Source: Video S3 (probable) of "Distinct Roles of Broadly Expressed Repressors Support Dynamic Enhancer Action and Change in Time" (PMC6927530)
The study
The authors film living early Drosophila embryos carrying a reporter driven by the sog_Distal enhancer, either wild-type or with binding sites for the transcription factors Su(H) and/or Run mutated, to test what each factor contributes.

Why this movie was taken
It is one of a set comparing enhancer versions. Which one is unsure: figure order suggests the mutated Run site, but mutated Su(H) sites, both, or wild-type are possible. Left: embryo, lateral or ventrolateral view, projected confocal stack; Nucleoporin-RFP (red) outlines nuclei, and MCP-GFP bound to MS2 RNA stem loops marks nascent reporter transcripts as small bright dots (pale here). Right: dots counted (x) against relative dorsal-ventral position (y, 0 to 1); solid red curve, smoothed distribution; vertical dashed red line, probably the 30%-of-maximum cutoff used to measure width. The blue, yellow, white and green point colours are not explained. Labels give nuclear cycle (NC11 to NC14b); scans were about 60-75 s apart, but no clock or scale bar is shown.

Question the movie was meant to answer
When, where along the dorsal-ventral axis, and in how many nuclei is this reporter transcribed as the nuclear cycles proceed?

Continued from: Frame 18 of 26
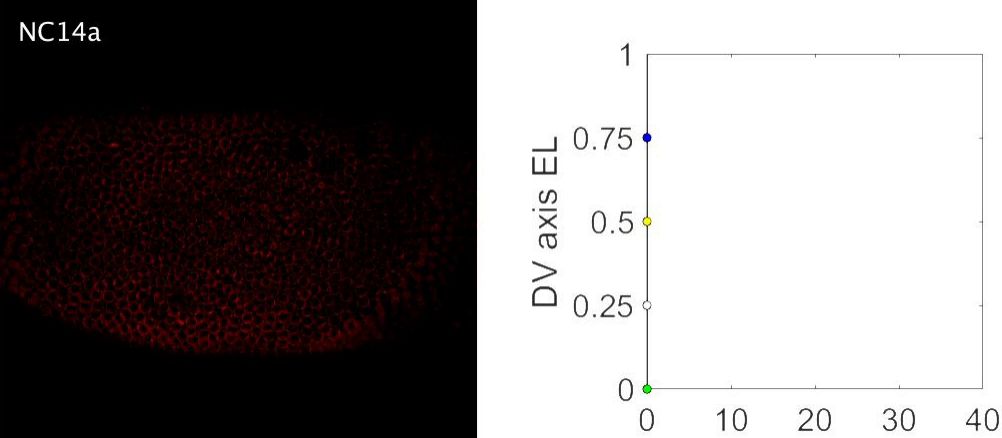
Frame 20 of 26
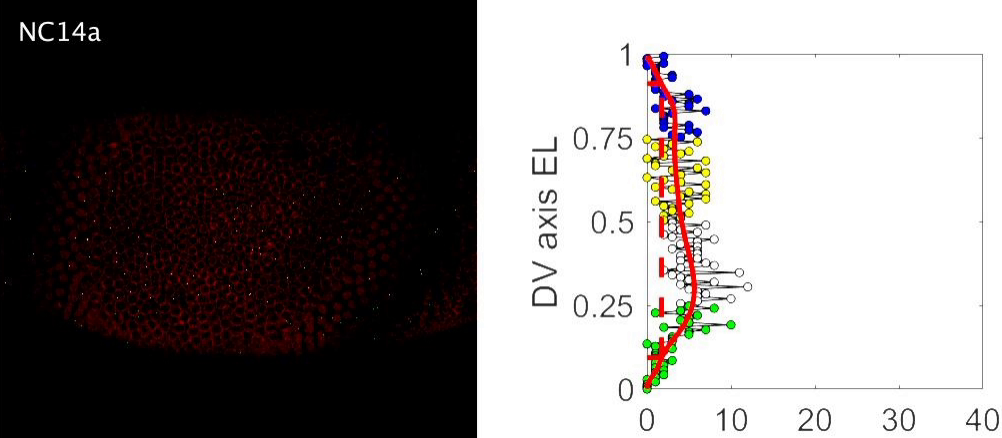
The mitosis that ends NC13 is advancing inward, and the first daughters have appeared. Filled, separate Nucleoporin-RFP bodies form a band at both ends around a central field that mostly keeps complete rings. Outside that band lie nearly dark zones where pores have dispersed. Beyond them, along the ventral margin at one end, small, tightly packed nuclei are rebuilding envelopes; they were just emerging one frame earlier. The NC14a label therefore fits only that extreme end, while most nuclei are still in NC13.

The reporter is weak but not fully off. With scoring resumed after two placeholder frames, the smoothed curve peaks near 6 around 0.3, about half its NC13 maximum, and isolated counts reach 10 to 12 between 0.19 and 0.36. The missing dots in those frames therefore should not be read as silencing. Fading transcription as chromosomes condense probably explains the low peak; early NC14 restart is less likely, since daughters are still few and confined to one end.

Dorsal of 0.5 the curve is near the usual background of 3 to 4, and many MCP-GFP dots lie between nuclei or in the dark zones, so the marked width, about 0.09 to 0.91, is again inflated.

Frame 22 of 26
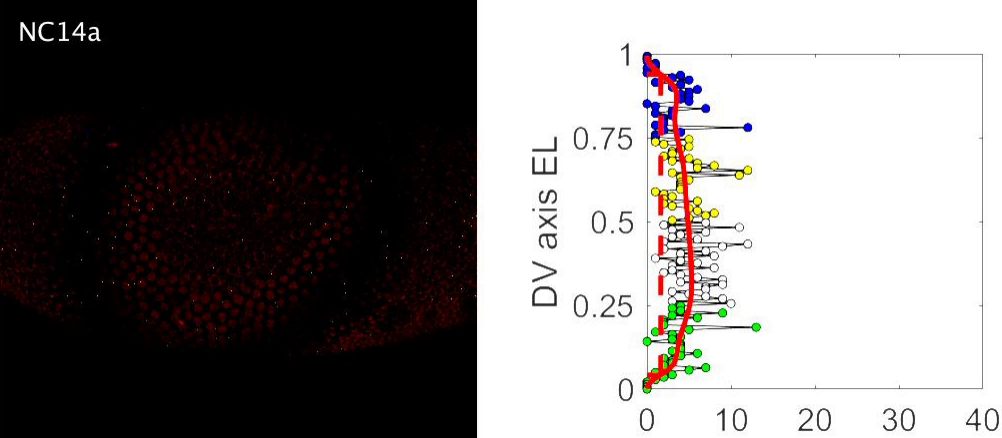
The division that ends NC13 has produced daughters at both ends, with the mitotic wave sweeping inward. At both ends Nucleoporin-RFP marks small, closely packed nuclei, daughters rebuilding envelopes. Next to them are nearly dark bands, as expected where pores have dispersed, and then filled bodies enclosing a shrinking core of fainter outlines. One frame earlier the filled zone was narrower and the core larger. The NC14a label so far fits only the ends.

The reporter is losing its dorsal-ventral pattern: the smoothed curve has flattened to about 5 from 0.25 to 0.5, barely above background. Mitotic silencing of the central nuclei is the likely cause. MCP-GFP dots lie even in the dark bands, and isolated counts near 12 at 0.65 and 0.78 have few comparably high neighbours, so they do not show dorsal expansion. The end daughters show no clear restart yet, and the marked width, about 0.05 to 0.94, mostly measures background.

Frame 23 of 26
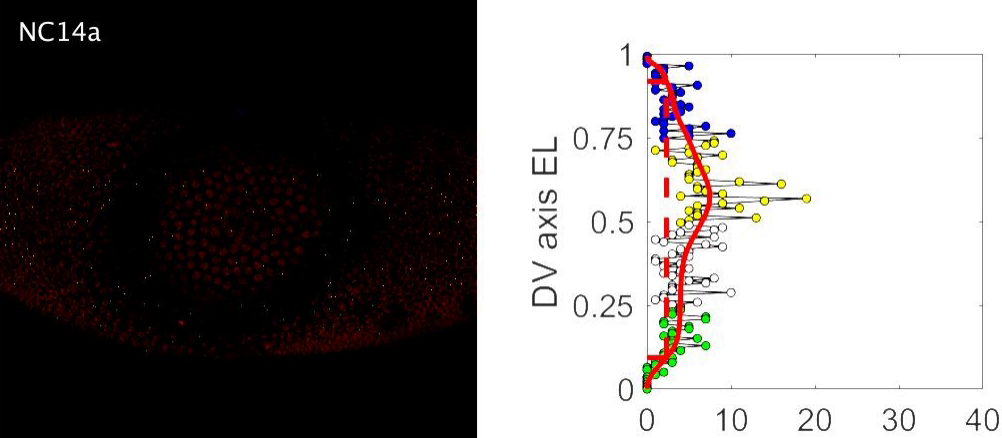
The end daughters are probably restarting the reporter while the center finishes dividing. The mitotic wave has moved inward: small, packed Nucleoporin-RFP nuclei now cover both ends and the ventral margin, while a dark ring, where pores have dispersed, encloses a smaller core of filled bodies. MCP-GFP dots are nearly three times as dense among the lateral end daughters as in the center, matching the head start seen in NC13.

The smoothed curve, flat near 5 one frame earlier, now peaks near 7 to 8 around 0.57, with several neighbouring counts of 11 to 19 between 0.51 and 0.62. That clustering argues against background, so the pair of counts near 12 around 0.65 dismissed in frame 22 may have been early restart. NC13, however, restarted near 0.31. The embryo's outline has not moved, and its nuclei showed no dorsal-ventral drift through frame 21, so a rotation large enough to explain this is unlikely, though nuclei cannot be followed through the division itself. Uneven mitotic exit could hide more ventral activity. A true dorsal shift therefore needs later scans, and the marked width, about 0.09 to 0.92, still includes background.

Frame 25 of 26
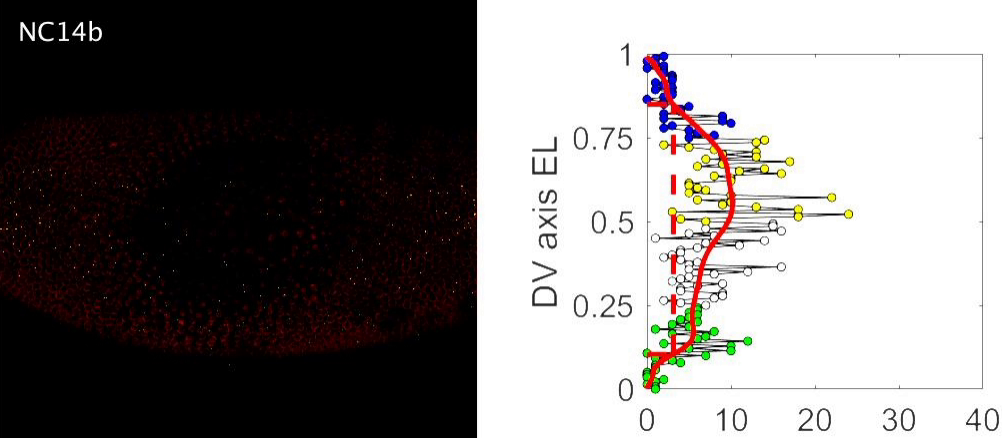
The reporter is strengthening in the first NC14 daughters while the last central nuclei divide. The core of filled bodies has lost nearly all its Nucleoporin-RFP signal, as expected with pores dispersed, and daughter rings have advanced around it. The center is still in mitosis, so the NC14b label again runs ahead of it. MCP-GFP dots cluster laterally at both ends; the few in the dark core may be early restart or background.

The smoothed peak has climbed over successive scans from about 7-8 to 10, staying near 0.55-0.6, with counts up to 24, so this dorsally placed restart is sustained. Frame 23's idea that uneven mitotic exit hides ventral activity now looks weaker: the ventral margin has rings but few dots, while the silent core overlaps the peak's own positions. Strengthening Snail repression could keep ventral counts low. The nuclear layer shows almost no dorsal-ventral drift since frame 23, so the band is not being carried dorsally now, but a shift during the division itself is not excluded and dorsal expansion remains unproven. The dorsal limit drops to about 0.85, partly because the higher peak raises the cutoff.

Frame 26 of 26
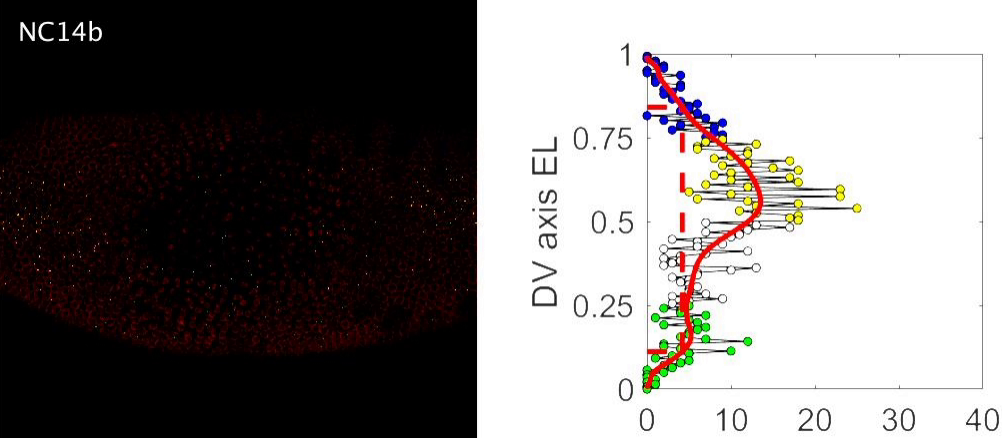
The first NC14 daughters are firing the reporter more strongly and within a sharper lateral band. The smoothed peak rises from about 10 to 13-14, the movie's highest, while staying near 0.56. Dense MCP-GFP dots at both ends show that early-exiting daughters supply most of it. Small Nucleoporin-RFP nuclei have also advanced into the dark core, so its division is closing, though its center remains dim and sparsely active.

Between about 0.2 and 0.4 the curve instead falls slightly, to near 5, although the ventral margin has rebuilt its nuclei. General recovery from mitosis would raise counts there too, so strengthening Snail repression is a plausible cause, but Snail is not imaged. In a companion embryo, probably with Su(H) sites mutated, the band also lies near 0.6 with ventral counts near background after its NC14 nuclei have all recovered, so unfinished mitosis is not needed to produce such a pattern. The more dorsal peak than in NC13 could still partly reflect an undetected shift during the division.

The marked width, about 0.11 to 0.84, overstates the band because its ventral part barely exceeds the cutoff. The movie ends before central nuclei recover, so the mature NC14 domain is not shown, and this embryo alone cannot reveal what Run or Su(H) contributes.

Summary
Maternal Dorsal, with Zelda, is known to activate sog in lateral nuclei, while rapid divisions repeatedly interrupt transcription. Times are frame numbers because no clock is shown, and intervals look uneven: nearly a whole interphase passes between frames 1 and 2 and between 6 and 7. In NC11, weak regional firing appeared (frame 2) and collapsed as mitosis moved in from the ends and ventral margin (2–4). Early-exiting daughters restarted soon after (5); in NC12 the active domain drifted from about 0.18 to 0.36 (5–8), partly because mitosis silenced ventral nuclei first, then shut down (9). A second wave swept inward (7–14), and daughters that exited first fired first (12). NC13 activity peaked near 0.36 (16), then faded (17–22).

A third inward division ran from frame 17 to the end. Small packed daughters at one end by frame 19–20, at both by 22, make it secure, so the NC14a and NC14b labels run ahead of the central nuclei. The ends restarted from 23, with the strongest band near 0.56 in 26. Frames 4, 6, 11, 18 and 19 hold no dots and only placeholder zeros, so they were probably unscored.

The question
Partly. The reporter fires in every labelled cycle, in bursts separated by division. Smoothed peaks were about 6 at 0.3 in NC11 (frame 2), 7–8 at 0.18–0.36 in NC12 (5, 7, 8), 11 at 0.36 in NC13 (16), and 13–14 at 0.56 in the first NC14 daughters (26). Dorsal and ventral edges are poorly defined, since the marked width often includes a background near 3.

How many nuclei fire is not answered. The plotted counts add up to several times the distinct dots the movie resolves, so they are not a nuclear total. Resolved dots were about 88 in frame 2, 108 in frame 7 and 164 in frame 16, while nuclei in one central region rose roughly from 40 to 80 to 150, so rising counts do not show a larger active fraction. Figure order favours the mutated Run site, but without a confirmed genotype and matched embryos the movie cannot show what Su(H) or Run contributes.

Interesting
1. Nuclei along the embryo's length get staggered transcription windows. In frames 10–14 and again in 23–26, daughters at the ends restart while central nuclei still divide, so equal Dorsal input could yield different transcript output. The stagger is secure; its consequence is a guess. Tracking individual nuclei and integrating MS2 signal from each mitotic exit would test it.

2. Silencing may precede visible envelope breakdown. In frame 9 few dots remain among ringed central nuclei. Early chromosome condensation is a probable cause, though poor detection could contribute. Confidence is moderate; faster imaging with a histone marker and an unpatterned MS2 reporter would test it.

3. The last restart sits more dorsally than NC13's peak (0.56 versus 0.36), while ventral counts stay low or fall slightly (25–26). Strengthening Snail repression could explain the ventral loss. Rotation is unlikely: the outline is fixed and nuclei show almost no dorsal-ventral drift in frames 14–21 and 23–26, though they cannot be followed through 21–23. A companion embryo, probably with mutated Su(H) sites, also ends with a band near 0.6, whereas another, probably wild-type, stays near 0.3; mounting angle could contribute. Confidence is low to moderate. A ventral landmark imaged alongside MS2, and a snail mutant, would separate these.

